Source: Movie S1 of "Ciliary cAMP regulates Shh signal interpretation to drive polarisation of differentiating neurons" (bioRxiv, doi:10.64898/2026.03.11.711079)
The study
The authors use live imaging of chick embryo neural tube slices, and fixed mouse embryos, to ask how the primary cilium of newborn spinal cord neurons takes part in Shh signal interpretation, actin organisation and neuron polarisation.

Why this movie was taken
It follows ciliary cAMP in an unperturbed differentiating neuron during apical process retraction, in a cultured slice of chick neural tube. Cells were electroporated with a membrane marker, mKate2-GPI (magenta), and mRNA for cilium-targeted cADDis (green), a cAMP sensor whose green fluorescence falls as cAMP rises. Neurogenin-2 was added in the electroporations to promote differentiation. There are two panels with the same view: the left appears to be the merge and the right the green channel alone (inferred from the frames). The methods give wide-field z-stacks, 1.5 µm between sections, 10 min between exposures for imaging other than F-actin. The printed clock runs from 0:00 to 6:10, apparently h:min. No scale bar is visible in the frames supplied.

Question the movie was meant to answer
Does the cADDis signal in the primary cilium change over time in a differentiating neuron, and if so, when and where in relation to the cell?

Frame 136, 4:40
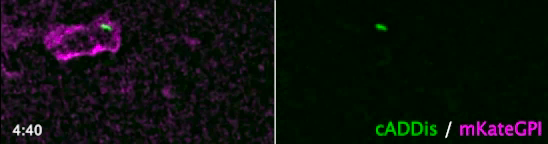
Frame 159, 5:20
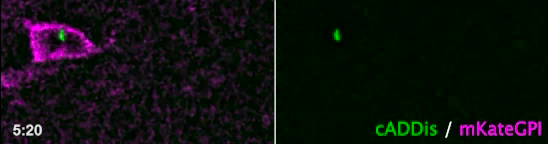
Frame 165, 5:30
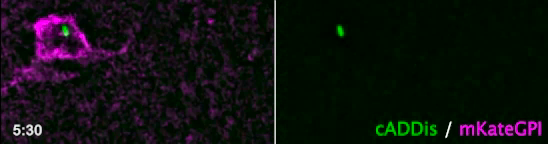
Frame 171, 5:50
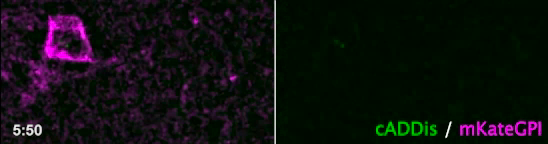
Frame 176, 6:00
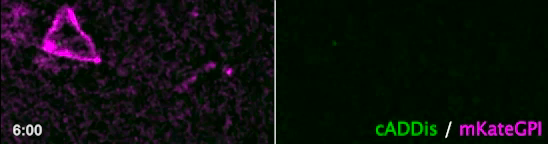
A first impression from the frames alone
The cilium turns through large angles and may invert its polarity just before its signal is lost. The rod lies along the flank at 4:50–5:10, crosswise at 5:20, tilted at 5:30 and near the apical-basal axis again at 5:40. The part of the rod overlapping mKate2-GPI is toward the apical end at 4:50, the lower end in the image plane at 5:30 and the basal end at 5:40. If that overlap marks one fixed end, such as the ciliary pocket or base, the cilium turned progressively by roughly half a circle rather than wobbling. This would reverse which way the cilium and mother centriole point as the neuron repolarises. The membrane-rich end is a guess: until 5:10 the rod touches the body outline, which could produce the overlap by chance.

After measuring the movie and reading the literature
Cilium swings sideways, but no proven reversal
In one newborn chick neuron the cilium swings by about a right angle after reaching the cell body and then lies back near its old line, but this movie cannot show whether its two ends swapped.

No file labels the base of the cilium, gives its 3D direction or samples faster than 10 min at this stage, so the decisive test of an end-for-end turn cannot be run. What can be measured confirms a turn in one cell and does not support an inversion.

As the newborn neuron withdraws its apical process it carries a rebuilt cilium to the cell body. From 4:50 to 5:10 the rod lies within 11 degrees of horizontal; at 5:20 it is crosswise (-85), at 5:30 -74 and at 5:40 -9. Only 2 of 12 steps from 3:30 to 5:40 reach 60 degrees, both after 5:10. The soma changes from tapered to four-sided during the first.

The inversion rests on membrane label marking one end. Two of its three overlaps are there: the lower end at 5:30 and the basal end at 5:40. The starting one, apical at 4:50, is not; red peaks at both ends because the rod lies on the cell outline. Random rods in the same cell match the 5:30 value 2% of the time and the 5:40 value 12%. During retraction red was greater on the cell-body side at 11 of 11 time points, though only 2 of 11 stand out singly and the geometry favours that side. It is the same side as at 5:40, which suggests away and back. The axis and the label also disagree: the short route from 5:30 takes the lower end right, yet red is left at 5:40.

Against my reading: shortest-path steps do add to about 159 degrees in one sense; the 5:30 overlap is unusual; and S1's 84-degree step is larger than any clean step in the other movies (S5 2 of 23 steps at 60 or more, S6 1 of 13, S7 0 of 4 on the soma). Moderate turns occur in all three readable movies, including knockdown and SAG cells that keep their signal, so a link between turning and signal loss is unproved. Pivoting on a moving soma is inference.

The paper prints horizontal and upright views of this cilium in Fig 1E without comment and plots intensity only. The nearest opened paper, from the same group, describes cilium travel to the cell body; only the angle series for one cell is added here. In zebrafish retina the centrosome stays with the retracting process while the axon grows opposite, 20/20 cells, so a centriole reversal is not required for axon growth there. Supplementary figure pages and Figs 3-5 were not opened. A two-colour base-tip marker in 3D at about one-minute intervals would decide it. Low interest until then.

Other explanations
1. Half-turn with inversion, about 0.12. FOR: same-sense shortest-path sum of about 159 deg; overlap at 5:30 (0.02). AGAINST: the first step is 84 one way or 96 the other, not separable. If the 5:30 lower end is followed by the short 64-deg route it goes to the RIGHT, but red is on the LEFT at 5:40, requiring about 116 deg the other way. The claimed starting overlap (4:50) is absent, and the red side at 5:40 equals that of retraction in 11 of 11 points (mostly weak singly).
2. Mainly projection or z-tilt exaggerating a small 3D change, about 0.13; video and deconvolution alone cannot make an 84-deg axis change.
3. Other, about 0.05.
Separate questions: the overlap being chance crossing with membrane rather than a fixed end, about 0.75 (5:40 matched by 12% of random rods; 5:30 by 2%, one of 20 time points tested; chroma sharing makes red inside a green rod unreliable). The turn causing or predicting signal loss, about 0.05: untested; S5 and S7 cilia turn while their peak-to-noise stays (S5 13.9 to 15.5; S7 2.7 to 5.3), but those are perturbed cells, one per movie.

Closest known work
Nearest opened: PMC7252506 (passages), same group and system: the Arl13b particle stays at the process tip, elongates and ends near the cell body as the axon begins; centrosome and cilium imaged in fixed 3D. Same: cilium travel. Left as new: only an axis-versus-time reading for one cell at arrival on the soma; the passages returned give no angle over time.
PMC1636330 (passages): zebrafish retinal ganglion cells; centrosome stays with the retracting apical process in 20/20 cells while the axon grows opposite, and does not predict axon site. Differs: retina, no cilium vector.
PMC10695954 (passages): ciliary cAMP/cGMP affects interneuron direction; angles are of leading processes.
Not opened, abstract openings only: PMC3555858 (flow-driven cilium bending and rigid-body rotation), PMC12250621 (brain cilia orientation by region and time), PMC5653239 (centrosome retention), PMC11320830 (intracellular cilia).

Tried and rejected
Green taper or skew to tell base from tip: -0.2 to +0.1 at 4:50-5:40, uninformative. Panel alignment by single peaks was inconsistent; replaced by correlation registration. S7 automatic tracking jumped to printed text after time point 15; replaced by hand-seeded fits, elongated points only. S5's 83-deg first step is a kinked shape, not counted; S6 steps of 61-90 deg late in the movie involve poorly elongated or faint rods, not counted. Red asymmetries at 5:50-6:10 (-0.30, +0.22, +0.30) come from residual faint spots and are not interpreted. S4 cilium too dot-like. Compression repeats were not treated as independent data.

